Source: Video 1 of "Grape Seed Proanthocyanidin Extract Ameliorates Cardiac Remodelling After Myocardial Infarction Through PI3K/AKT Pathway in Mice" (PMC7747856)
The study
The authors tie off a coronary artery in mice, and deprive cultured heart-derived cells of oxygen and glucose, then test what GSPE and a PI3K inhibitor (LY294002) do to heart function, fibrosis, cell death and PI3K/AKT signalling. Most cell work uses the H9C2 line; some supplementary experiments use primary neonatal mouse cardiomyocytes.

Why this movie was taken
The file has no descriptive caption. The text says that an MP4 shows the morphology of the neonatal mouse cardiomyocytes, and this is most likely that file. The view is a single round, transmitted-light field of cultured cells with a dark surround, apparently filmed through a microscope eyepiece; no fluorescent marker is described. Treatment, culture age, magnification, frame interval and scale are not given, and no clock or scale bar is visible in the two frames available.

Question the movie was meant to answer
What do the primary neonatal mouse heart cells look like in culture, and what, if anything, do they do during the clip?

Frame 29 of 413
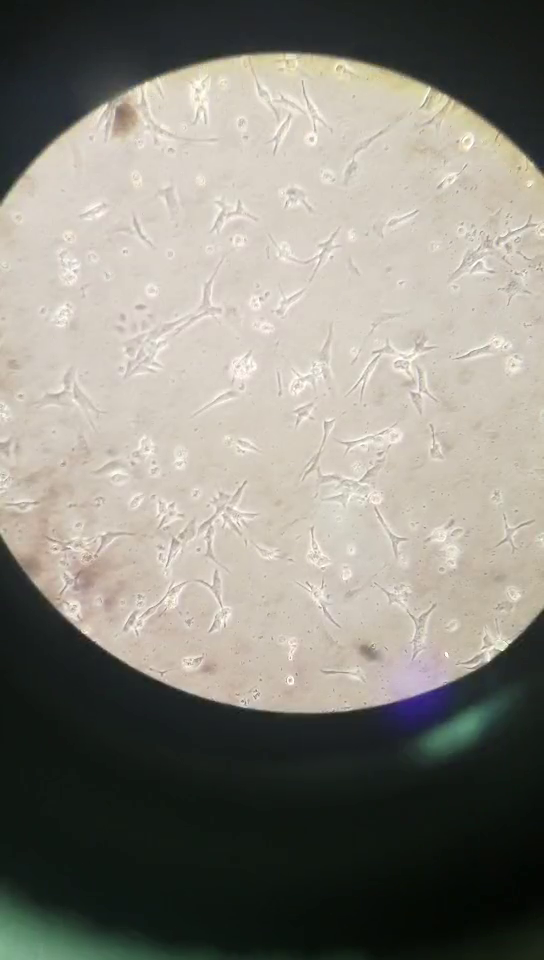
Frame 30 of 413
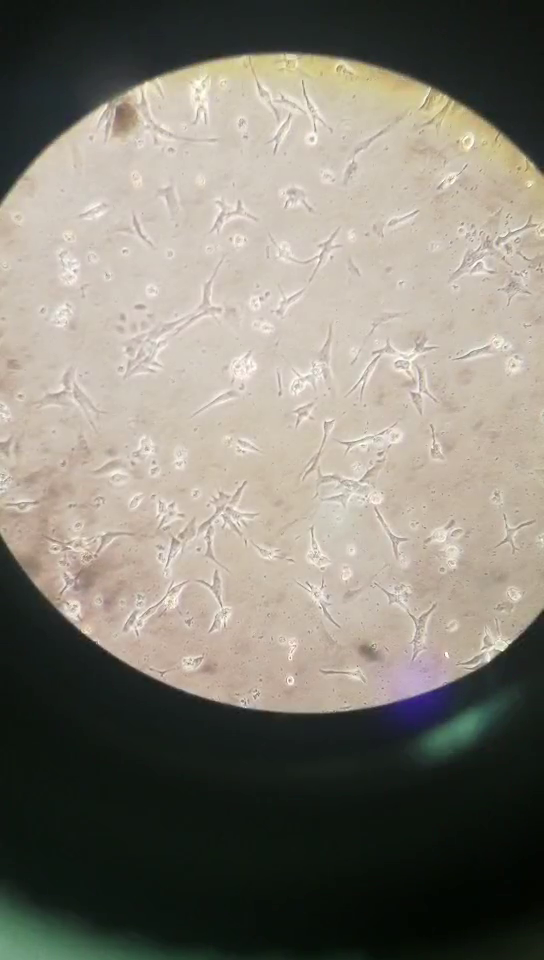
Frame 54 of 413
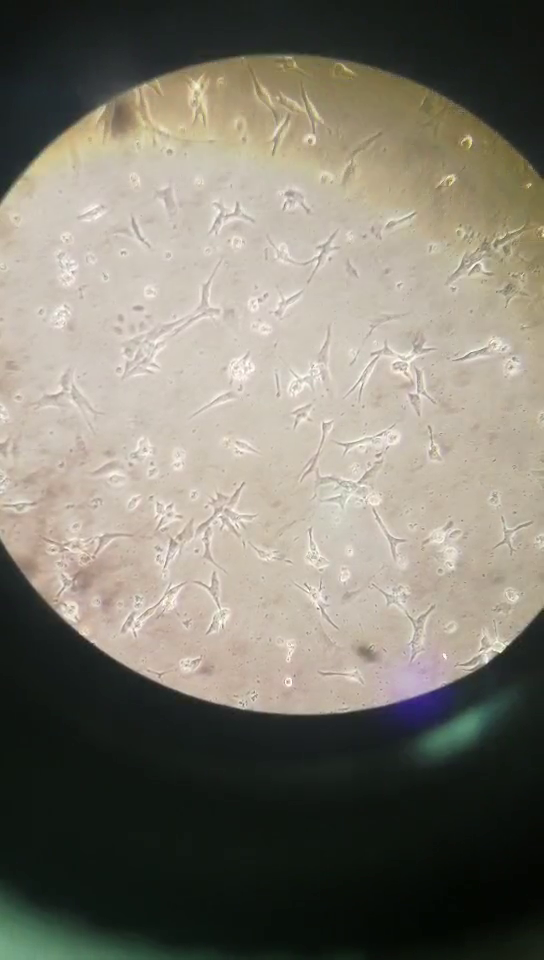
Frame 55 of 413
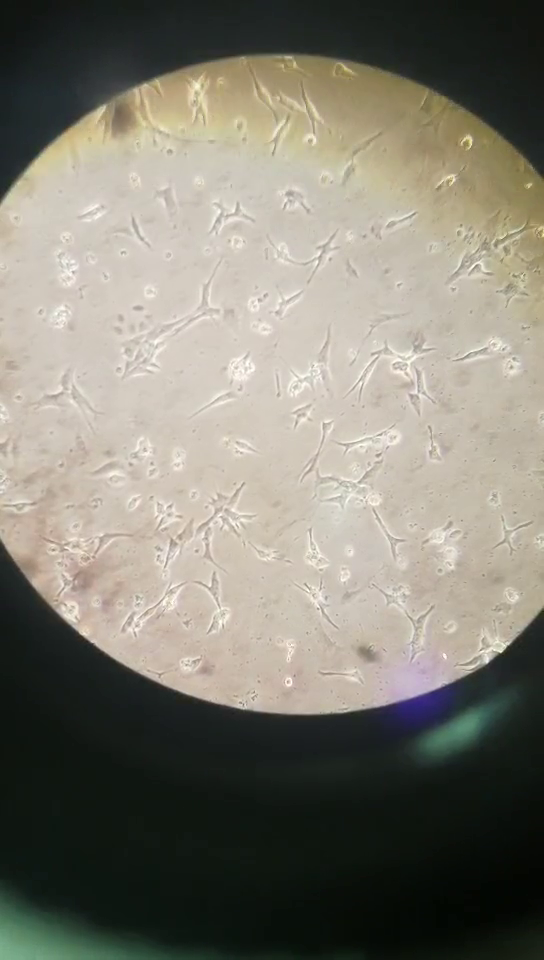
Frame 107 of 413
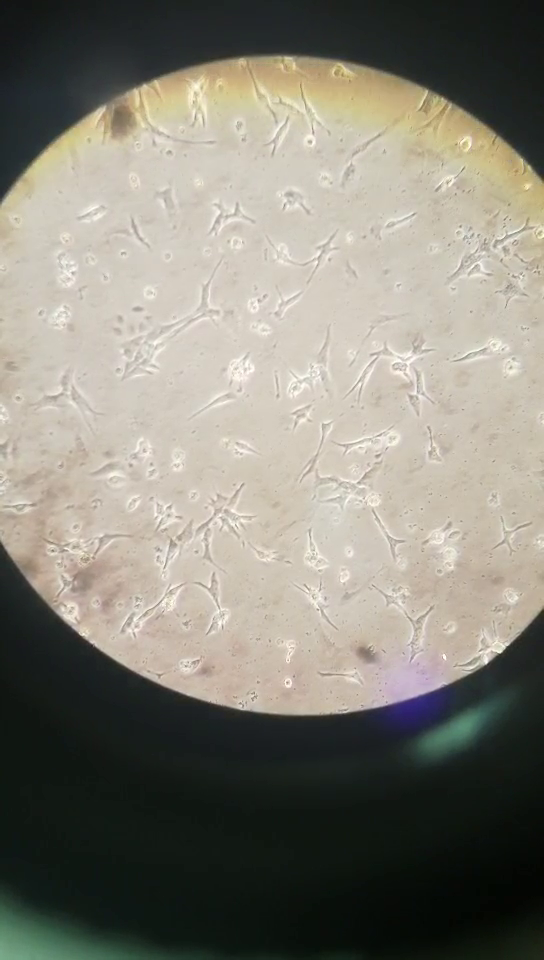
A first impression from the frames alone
A distant cell keeps exact time with one cluster across apparently bare substrate. The triangular cell contracts within about a frame of the multi-armed cluster in all 12 recorded beats, although that cluster's own intervals vary from about 25 to 40 frames. Sharing such an irregular rhythm is much stronger evidence of a link than sharing a regular one. Other groups at similar distances do not do this. A small spindle cell between them moves weakly in some beats. Possible links are unresolved thin processes carrying current, a non-beating fibroblast acting as a passive cable, or a taut process that simply tugs the triangular cell, which would then not be contracting at all. The synchrony is seen; the bridge is inference.

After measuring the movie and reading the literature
Separate heart cells beat together, perhaps through a go-between
In one video of newborn mouse heart cells, one apparently separate triangular cell contracts in step with a nearby cluster in all 12 irregular beats, and a small cell lying between them moves with the same rhythm, so they are probably joined through a chain of cells, although the joins themselves cannot be seen.

The mechanism cannot be tested in this clip: there is no calcium or voltage signal, no cell marker, no frame rate, no scale and no second movie. What can be tested is timing and motion, for one pair of cells.

Newborn mouse heart cells beat on their own, and unconnected groups should drift apart. In this field the arch cell beats 19 times, the right cluster 14 and an upper group 5, without fixed relation to the multi-armed cluster. A triangular cell about 90 pixels from that cluster is different. Both beat 12 times, their onsets differ by 0.14 ± 0.37 frames, and their uneven intervals correlate at 0.995. No surrogate in 20,000 came within four times the observed error. I repeated the motion measurement with a simpler registration and with one that ignored all beating cells; the result did not change. The observation is confirmed for 12 of 12 beats.

Is the triangle merely tugged? Its neck and body move about 0.4 to 0.5 pixel along its own axis, slightly away from the cluster, in 12 of 12 beats; its tip hardly moves and its base moves 0.14 to 0.15 pixel. This fits active shortening and speaks against a pull from the cluster.

Is the gap bare? Mostly not. A spindle cell fills much of it and moves about 0.4 pixel in 12 of 12 beats, with still tips. The first reader called this weak and occasional. Its trace is noisy, however, and begins to rise before the cluster's, so the order of activation cannot be read. By eye, 10 to 15 pixels without a visible process remain between spindle and triangle.

The most economical reading is a coupled chain, at about 75%. That the spindle carries the signal, what cell type it is, and gap-junction coupling are inferred. Substrate strain remains possible: debris in the gap does not move detectably, but strain below about 0.2 pixel would be missed. One measurement cuts against perfect specificity: the arch apex shows 0.15 to 0.19 pixel, just above its null, in 8 to 9 of 12 beats.

In the passages found, the paper mentions the clip only as morphology. Its Methods as read, Figures 5 to 7 and supplement text concern other assays. Locking of separated myocytes through one fibroblast is published, as are locking through thin contacts and at a distance. This is an ordinary example, carefully measured.

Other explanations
1. Unresolved thin process or nanotube going straight to the triangle, bypassing the spindle: not excluded, about 10%.
2. Mechanical entrainment through the substrate (known on soft gels): about 8%. Against: gap debris shows no beat-locked shift above its null; the right cluster, also close to the triangle, does not entrain it. Limit: an injected 0.2 px shift is recovered as 0.21-0.23 px, but the debris nulls reach 0.11-0.26 px, so strain below about 0.2 px would be missed. Substrate stiffness is unknown.
3. Triangle passively tugged by the cluster: about 4%. Against: motion is along its own axis, mostly perpendicular to and slightly away from the cluster, tip still. A pull from below is not fully ruled out since the base moves 0.14-0.15 px the same way.
4. Registration, lighting or compression artefact: about 2%. Against: survives two other registrations, including one with the beating cells masked; nearby cells keep other rhythms. The arch-apex residual of 0.15-0.19 px shows that small spurious or leaked motion can occur, but it is below half the triangle neck's.
5. Chance match of two pacemakers: below 1%.
6. Spindle passively pulled while the link runs elsewhere: not excluded; its left tip hardly moves, which speaks against it. Included in the chain uncertainty.

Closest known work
PMC3123623 (passages opened), nearest: two cardiomyocytes on a chip joined by one fibroblast beat in synchrony with about 0.7 to 2.2 ms delay, 11 ms with two fibroblasts. Same: separated myocytes locked through an intermediate cell. Differs: built network, electrodes, known bridge cell.
PMC517946 (passages opened): isolated rat myocytes synchronise after contact through a narrow channel. Differs: patterned, contact seen.
PMC5797104 (passages opened): theory paper that cites synchrony over up to 300 µm through fibroblasts and at about 100 µm on an elastic gel without contact. Differs: defined bridge or gel.
PMC10538996, PMC4632504, PMC8178324: search results only.
Left as new: only this one unmarked example in a random sparse mouse culture; no new mechanism.

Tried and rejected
- Worry that the smooth warp made a false recoil beside the cluster: rejected, the motion is unchanged without the warp and with beating cells masked.
- First components without lighting removal were field-wide steps in non-beating regions. Projecting these out dropped one different beat from each list at the peak threshold used, leaving 11 and 11; the 12/12 uses unprojected traces.
- 'Other groups do not do this' is too strong: cells above the right cluster at (358,400), and weakly (316,406), share its beat.
- Faint process at (287,488): no locked motion.
- Conduction delay: lag 0.14 frames, SEM about 0.1, unknown frame rate; not measurable.
- Earlier statement that gap debris does not move is narrowed to 'not above about 0.2 px'.

